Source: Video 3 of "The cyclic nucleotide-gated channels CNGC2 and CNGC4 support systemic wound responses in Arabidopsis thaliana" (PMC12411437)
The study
The authors wound one leaf or the main root of Arabidopsis plants and test, in mutants of CNGC family ion channels, how undamaged parts of the plant respond, using defence gene expression and calcium imaging.

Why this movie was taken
CNGC19 had earlier been linked to calcium signals at the site of damage, so the cngc19-1 knockout was filmed after wounding. The plant expresses the calcium sensor GCaMP3 throughout (green, brighter when calcium rises; colour bar from low to high calcium). One leaf is crushed with tweezers; which leaf is not marked in the frames. Single panel, whole 2-week-old plant on gel medium, widefield fluorescence zoom microscope. One image every 2 s; the printed clock (min:s) runs from 00:00 to 04:38. In the paper, recordings begin about 1 min before wounding, but the moment of wounding is not labelled here. Brightness was linearly increased for viewing. Scale bar 1000 µm.

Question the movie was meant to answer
Does calcium change in a cngc19-1 plant after one leaf is wounded and, if so, where and when?

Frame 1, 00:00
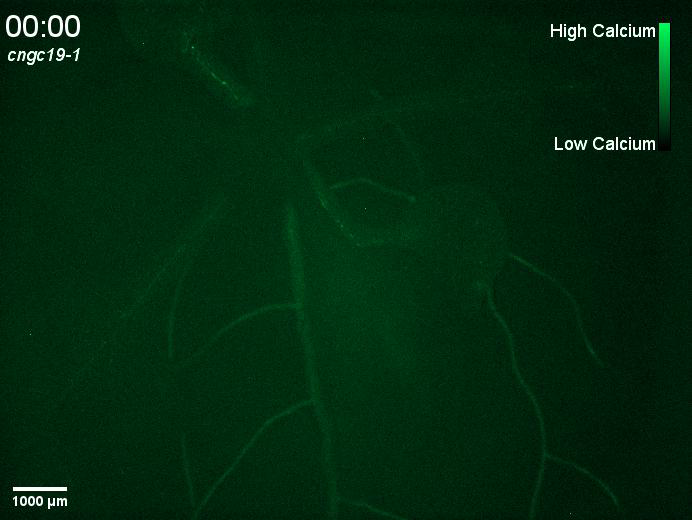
The system is an intact two-week-old *Arabidopsis* seedling, with leaves and petioles meeting at a central crown and a main root branching into laterals, all joined by continuous vasculature. Its cells normally hold cytosolic calcium near 100 nM by pumping it into the vacuole, the ER and the cell wall space, so opening a channel can raise it within seconds. In wild-type plants, crushing a leaf is known to release glutamate and disturb vascular pressure. Glutamate receptor-like channels, mainly GLR3.3 and GLR3.6, then help carry calcium and electrical signals through the veins to connected leaves, where they promote jasmonate defences. CNGC19, a plasma membrane calcium channel, has been linked to calcium signals near damage. Its loss here tests whether the local rise, the long-distance signal, or both depend on it.

The plant now appears to be at rest. GCaMP3 is dim throughout, the leaf blades barely emerge from background, and no bright front spreads from any leaf. The main root, laterals and some petioles are faintly visible, but this probably reflects sensor amount, tissue thickness and focus as much as calcium. The small bright specks along two petiole-like stalks cannot be called signals from one frame. If the usual one-minute lead applies, this is the pre-wound baseline.

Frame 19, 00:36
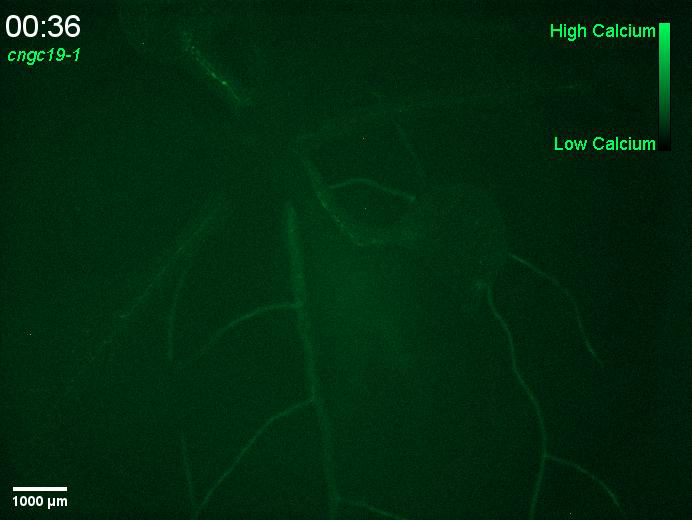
The plant is still at rest, and almost all of it shows no change in cytosolic calcium over these 36 seconds. GCaMP3 stays equally dim in the leaf blades, main root and laterals, with no local flash or travelling front, so there is no sign yet that a leaf has been crushed. The one exception is the petiole above the crown, where the brightest specks keep their places but gain roughly 15% in signal, slowly and without spiking. Sensor-rich cells whose calcium is creeping up would do this, but so would a small change of focus, and autofluorescence can still contribute.

This steadiness suggests that, without CNGC19, calcium pumps and exchangers still balance leakage into the cytosol, and that the plant is not producing large spontaneous waves. It does not show that resting calcium matches wild type, because GCaMP3 responds weakly near 100 nM and its brightness also depends on sensor amount. What it does provide is a nearly stable baseline against which a wound response should stand out.

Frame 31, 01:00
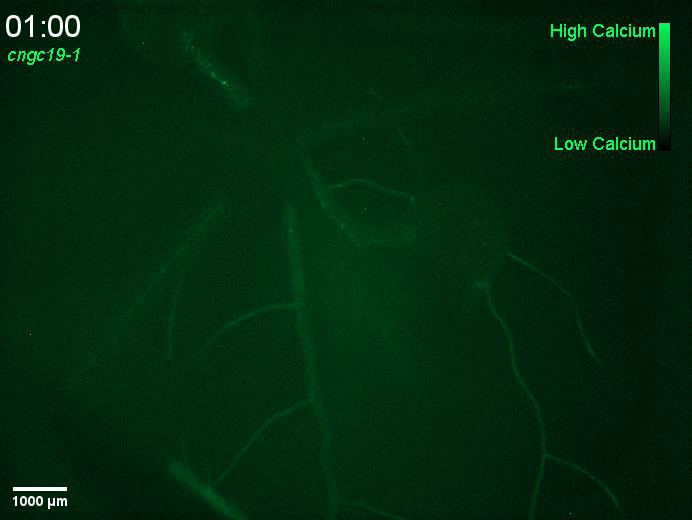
The plant holds its resting calcium level nearly everywhere up to about one minute, and the wounding step is probably just beginning. GCaMP3 stays dim in the crown, blades, main root and laterals, with no local flash or travelling front. Only the specks in the petiole above the crown go on brightening slowly, to nearly a third above their starting level; this began well before anything touched the plant, so it is a drift in focus or in resting calcium rather than a wound response.

The bright bar that appears abruptly across a lower lateral root is unlikely to be a calcium signal. It follows no organ, hides part of that root and comes with a shadow over the neighbouring area, so it is more probably the tweezers reflecting light as they approach. This fits the usual one-minute baseline and suggests that the nearby leaf, whose petiole runs toward that side, may be the target, though no crushing is visible yet.

Slight shifts in the roots and a blurrier petiole suggest that the plant or gel is being disturbed. If so, this touch has not triggered a detectable calcium rise so far, although touch alone can do so in other plants.

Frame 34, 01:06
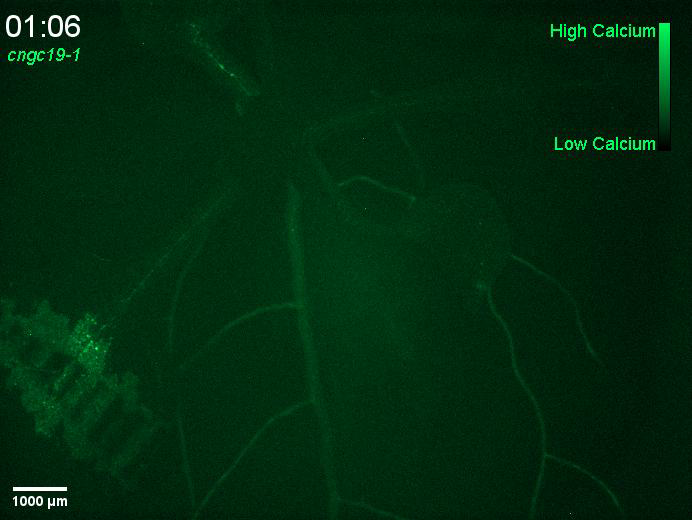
The plant has now been wounded, and cells of the crushed leaf are showing high calcium within about 2 to 4 seconds of the tweezers passing over it. This blade, almost invisible at rest, now stands out in ridged bands that match a toothed grip. GCaMP3 is brightest in granular, roughly cell-sized spots at the blade base, beside the petiole. This confirms the target suggested earlier.

Torn membranes probably let calcium pour in from the cell wall space and vacuole, while stretch and glutamate released from broken cells may open channels in surviving neighbours. The darker bands may be cells that lost their cytosol and sensor, or tissue pressed out of focus. Sensor leaking into calcium-rich sap could also add signal, so not every bright spot need be a living cell.

A strong local rise therefore does not strictly require CNGC19, though its size cannot be compared with wild type here. The petiole shows only a thin speckled line, perhaps just sharper focus, and the crown, other leaves and roots remain dim, so no long-distance signal is evident yet.

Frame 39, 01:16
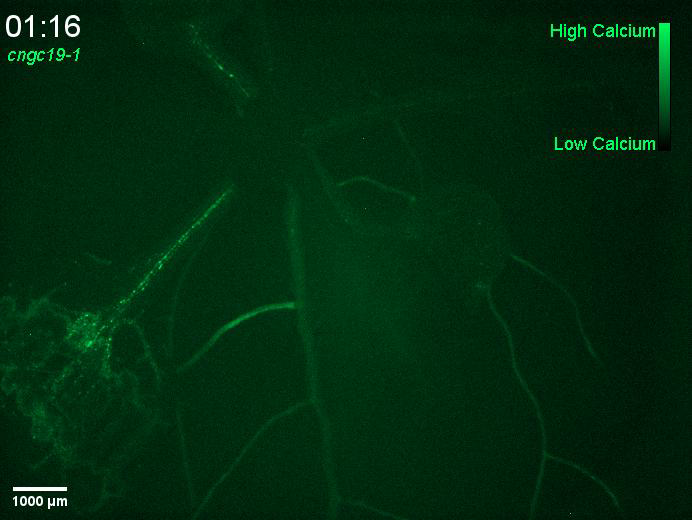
The calcium response has left the crushed blade and now occupies its petiole. GCaMP3 brightens along the half of the central strand nearer the blade by 01:08, and reaches the crown end by 01:10 to 01:12, covering about 3.5 to 4 mm in 4 to 6 seconds. The faint speckled line at 01:06 ran evenly along the whole petiole, and the specks of the petiole above the crown sharpened at the same moment, so that line was more likely focus than the start of the front. A speed of roughly 0.6 to 0.9 mm/s lies in the upper part of the range reported for vascular waves in Arabidopsis, about 0.06 to 1 mm/s (PMC9586480), so CNGC19 seems dispensable for this step. The bright spots are probably cells in or beside the vein, responding to glutamate or pressure changes.

In the blade, diffuse signal fades while the base and fine strands, probably veins or margin, stay bright. Surviving cells may be pumping calcium out, or broken cells losing sensor.

One lateral root also brightens from 01:08, most strongly midway along, then toward the main root. The main root and crown stay dim, so it was more probably touched by the tweezers, which had just passed over its outer end, than reached by the leaf signal. Other leaves show no response yet.

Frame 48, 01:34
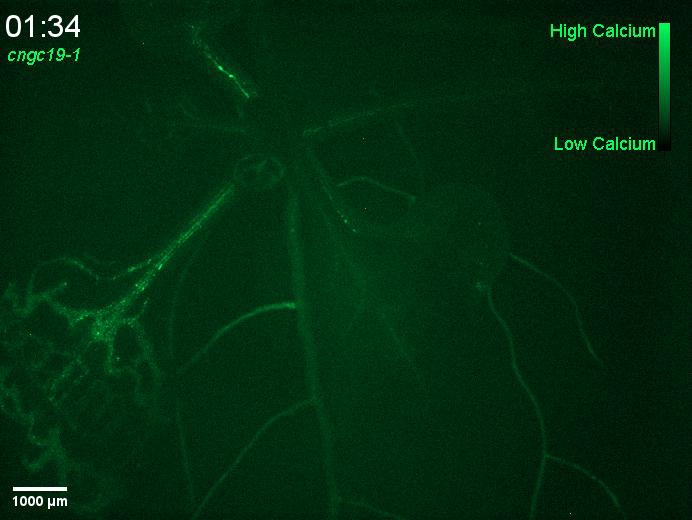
The wound signal has now become systemic: undamaged leaves raise calcium without CNGC19. GCaMP3 first brightens from about 01:20 at the crown end of the petiole above the crown, and by 01:22 to 01:24 in the midrib of the leaf beside the wounded one. The looped veins of a very young leaf at the crown follow from about 01:26, and by 01:34 finer veins of the neighbouring leaf, the midrib of the leaf below the crown and the base of the long petiole on the other side are visible too. The first of these comes only 8 to 10 seconds after the signal reached the crown end of the injured petiole, which suggests that it crossed the stem vasculature, out of sight, before branching. Vein-first spread fits the GLR-dependent route, though pressure or carried glutamate could contribute.

The wounded petiole itself keeps brightening and more of its width responds. In the wounded blade, branching strands strengthen around the base, and a side strand fills in more slowly, probably as calcium rises in surviving cells.

The lateral root dims from its outer end, staying brightest at its junction, and the main root barely changes, supporting local touch there. The specks in the petiole above the crown brighten together with new cells around them, so some are probably sensor-containing cells rather than autofluorescent material.

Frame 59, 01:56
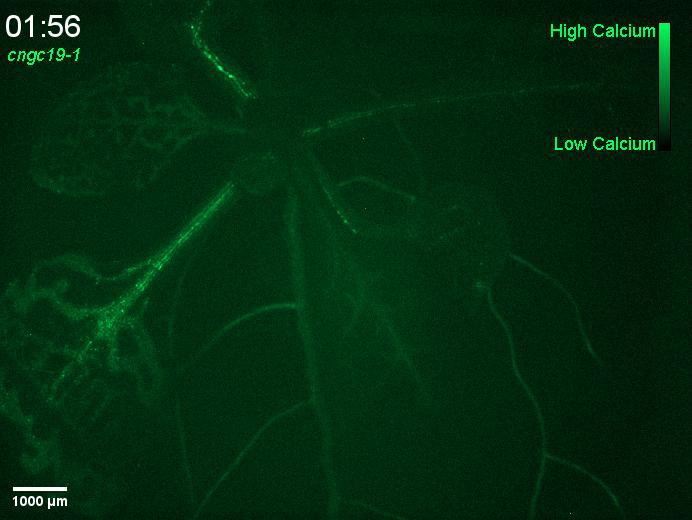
The undamaged leaves are now passing the wound signal from their main veins into finer veins and, in places, the blade. In the leaf beside the wounded one, whose blade is about 3 mm long, GCaMP3 rises from the midrib base into a vein network by about 01:42 to 01:48, then along the far margin by 01:48 to 01:56. The front covers the outer 2 mm in about 16 to 18 seconds, roughly 0.1 mm/s, several times slower than in the wounded petiole. That is still within the range measured for vascular waves and more than ten times faster than waves spreading through leaf tissue (PMC9586480), so the signal is probably still carried in the veins here, with flow slowing as they divide.

The young crown leaf loses its vein pattern to a faint diffuse glow, probably as mesophyll responds and veins recover. Other petioles brighten farther outward, and side veins appear in the leaf below the crown.

The wounded petiole does not merely stay high: its signal climbs by almost half over these 22 seconds as cells flanking the central strand join in, suggesting continued calcium entry and sideways spread. The touched lateral root keeps fading and the main root shows no clear wave, so the response without CNGC19 remains mainly in the shoot.

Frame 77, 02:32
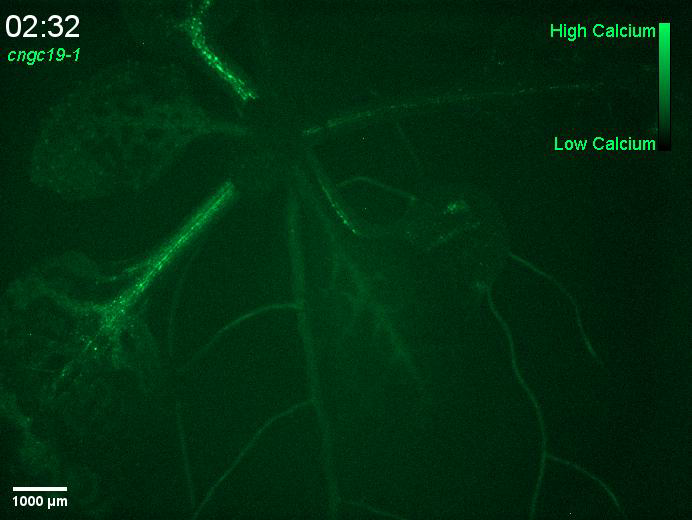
The undamaged leaves are moving from a vein-led calcium signal to a weaker, broader response in the blade. In the leaf beside the wounded one, the outer blade fills in by about 02:14 and is brightest near 02:22. The vein network then loses contrast as a diffuse, speckled glow occupies the spaces between veins, leaving dark islands. Tissue within about 70 µm of the veins responds some 25 seconds after tissue beside them, only a few micrometres per second, so mesophyll and epidermal cells are probably answering a trigger that leaks out of the veins. In wild type this slow step is explained by amino acids diffusing through the cell wall space and opening GLR3.3, and does not need open plasmodesmata (PMC9586480). The dark islands may be cells that never reached threshold.

A small rounded blade on the other side of the crown, perhaps a cotyledon, develops a bright patch from about 01:56 to 02:22 that persists, showing that arrival times differ between organs. The petiole above the crown recruits more cell files and almost doubles its rise, while the young crown leaf fades to less than half of its peak.

The wounded blade's strands fade, but its petiole brightens further until about 02:20 and then levels off, suggesting prolonged calcium entry or slow clearance there. The main root still shows no wave.

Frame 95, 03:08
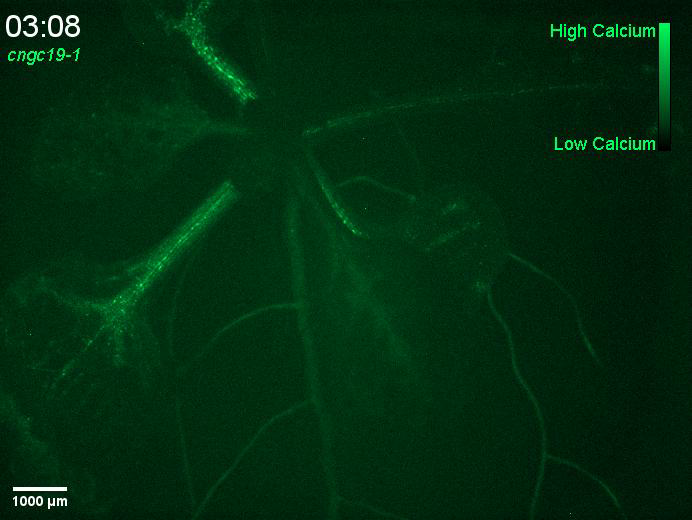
The plant's organs now diverge: the outer blade of the neighbouring leaf is recovering, while petioles of unwounded organs are still gaining calcium signal. In the leaf beside the wounded one, the glow of the outer blade falls to a little under half of its peak, whereas the blade base and petiole do not fall at all. The base responded first, so recovery does not simply follow arrival order; cells near the main vein may receive a stronger or longer trigger. In the outer blade, Ca²⁺-ATPases and vacuolar exchangers are probably outpacing entry, without needing CNGC19.

The petiole above the crown brightens by another quarter and its signal extends into the blade base beyond, and the presumed cotyledon's petiole nearly doubles its rise as more cell files respond. The bright patch in that cotyledon fades to about two thirds, but a streak beside it grows. The leaf below the crown lags behind: its side veins blur into a weak glow, probably as surrounding mesophyll responds.

The wounded blade keeps fading between its strands, and the central files of its petiole begin to dim while the petiole as a whole holds level, perhaps because damaged tissue still supplies glutamate. Prolonged elevation is therefore not confined to the wounded leaf. The main root remains unchanged.

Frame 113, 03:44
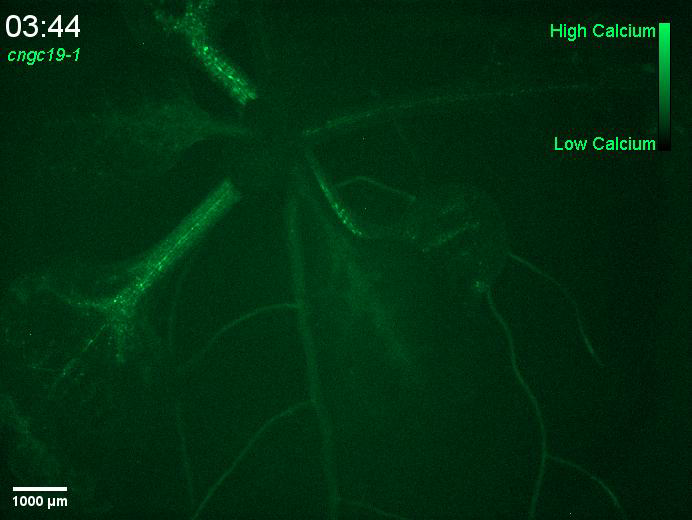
The plant is in slow, uneven recovery: no new wave appears, and its remaining calcium signal is concentrated around petioles and blade bases. In the leaf beside the wounded one, the outer blade is now close to its resting level, at about a sixth of its peak, while the base and petiole hold a weak, even glow. This supports longer or stronger stimulation near the main vein, although thicker tissue or more sensor there could also help the base stand out.

In the wounded petiole, the bright cell files dim and blend into a more uniform glow, and the blade strands weaken. The most active cells are probably clearing calcium while the surrounding tissue lags. The petiole above the crown has passed its maximum and eases slightly, though many cells stay bright and the signal creeps a little farther into its blade base. The presumed cotyledon is later still: its petiole and the streak in its blade go on brightening while the original patch fades. The leaf below the crown changes little, and the main root shows no wave. Recovery without CNGC19 is therefore under way in some organs but not yet begun in others, about 2.5 minutes after wounding.

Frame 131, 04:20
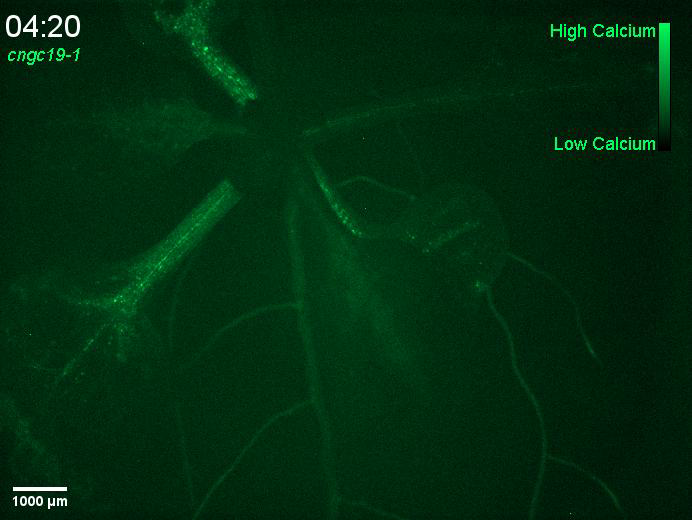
The plant continues its slow recovery with no new calcium wave, although one organ is still recruiting cells. GCaMP3 falls slightly in the wounded petiole and in the strands at its blade base, but a thin central line of bright cells persists there, so cells in or beside the vein probably still receive some trigger or clear calcium slowly. In the petiole above the crown many single cells stay bright while the signal eases by about a tenth; yet at the blade base beyond it GCaMP3 rises by roughly a tenth, as bright cells spread outward from the midrib. The late front in that leaf is thus still creeping into the blade about three minutes after wounding. The presumed cotyledon's petiole has levelled off. The leaf beside the wounded one and the leaf below the crown keep a faint glow near their bases, now changing very slowly.

Entry and removal therefore seem nearly balanced in petioles, while the neighbouring leaf's outer blade has recovered almost completely. Some remaining brightness may reflect abundant sensor, but these petioles were much dimmer before wounding, so calcium is probably still raised. The main root still shows no wave. Loss of CNGC19 has prevented neither the long-distance response nor its decline.

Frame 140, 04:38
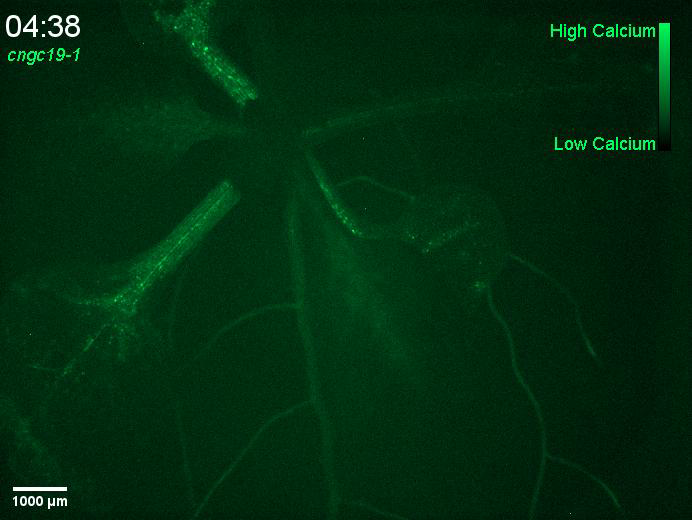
The plant barely changes over these last 18 seconds: GCaMP3 stays raised in the petioles, and no organ starts a new wave. The thin central line of bright cells in the wounded petiole and the scattered bright cells in the petiole above the crown persist, with differences close to frame-to-frame flicker; only the blade base beyond that second petiole still gains a little. Calcium entry and removal therefore look nearly balanced in the petioles, about 3.5 minutes after wounding. The same cells staying bright suggests a sustained rise rather than repeated spikes, although uneven sensor amount may add to the pattern.

Taken together, this *cngc19-1* plant raised calcium at the wound within seconds, along the injured petiole by about 01:12, and in undamaged leaves from about 01:20, while the main root showed no clear wave. CNGC19 is thus not essential for the long-distance signal in this plant. GLR channels probably carry much of it, but this movie does not test them, and a subtler effect on size, speed or recovery would need several wild-type plants measured alongside.

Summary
An *Arabidopsis* seedling links its organs through continuous vasculature, so damage in one leaf can open calcium channels in distant cells, after which pumps and exchangers restore low cytosolic calcium. This *cngc19-1* plant held dim, nearly steady GCaMP3 until about 01:00. By 01:06 the crushed blade showed high calcium, probably from torn membranes and channel opening in surviving neighbours. The signal ran along the injured petiole to its crown end by about 01:12, at 0.6 to 0.9 mm/s, and reached undamaged leaves from about 01:20, apparently through the stem. It then spread from main to finer veins by 01:56 and into the blade by about 02:14, probably as a trigger leaked out of the veins. The neighbouring leaf's outer blade had halved by 03:08 and largely recovered by 03:44. Petioles behaved differently: the wounded one brightened until about 02:20, the one above the crown until about 03:08 and the presumed cotyledon's until about 03:44, and all stayed raised to 04:38. A lateral root brightened at 01:08, probably touched by the tweezers, but the main root showed no clear wave. GLR channels, known carriers in wild type, probably contribute, but were not tested.

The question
Yes. Calcium rises without CNGC19, both at the wound and far from it. Against the baseline at 00:00, the crushed blade responds at 01:06. By 01:56 its petiole, the neighbouring leaf's vein network, other petioles and the leaf below the crown have responded. At 03:08 and 04:38 calcium remains raised mainly in petioles and blade bases. The study's wild-type leaf-wounding movie (Supplementary Video 1) shows the same order: the neighbouring midrib responds about 20 seconds after the crush, then the youngest leaf's veins and finer veins, with no clear main-root wave. The main root can report such a wave, because it brightens strongly when wounded itself in *cngc19-1* (Supplementary Video 4). The movie clearly answers whether, where and when calcium changes in this plant, though the exact wounding moment is inferred. It answers only partly what CNGC19 does: one plant per genotype shows it is not essential, but cannot exclude changes in strength, speed or duration.

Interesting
First, the signal slowed in steps: 0.6 to 0.9 mm/s in the wounded petiole, roughly 0.1 mm/s across the neighbouring blade, and only a few micrometres per second from its veins into the tissue between. The first two lie within the range of vascular waves attributed to bulk flow; the last resembles the slow waves attributed to amino acids diffusing through the cell wall space (PMC9586480). I am fairly sure of the differences, less of the cause. Kymographs in *glr3.3* plants and an apoplastic glutamate sensor would test it.

Second, petioles of unwounded organs kept brightening for one to two minutes after the wave arrived and stayed high, while the neighbouring leaf's outer blade recovered. Calcium entry may last longer there, or removal be slower. Confidence is moderate, because sensor amount and thickness differ; a ratiometric sensor and Ca²⁺-ATPase mutants would help. In the wild-type plant, patches near the neighbouring leaf's tip stayed bright much longer than this blade did. With one plant each this may be chance, but it is worth counting.

Third, the presumed cotyledon responded late and in a restricted patch, which peaked near 02:22 and then faded slowly while a streak beside it kept growing. Its vascular connections may route the signal unevenly. Confidence is low, since focus and organ identity are uncertain; repeated wounding of different leaves with vascular tracing would test it.

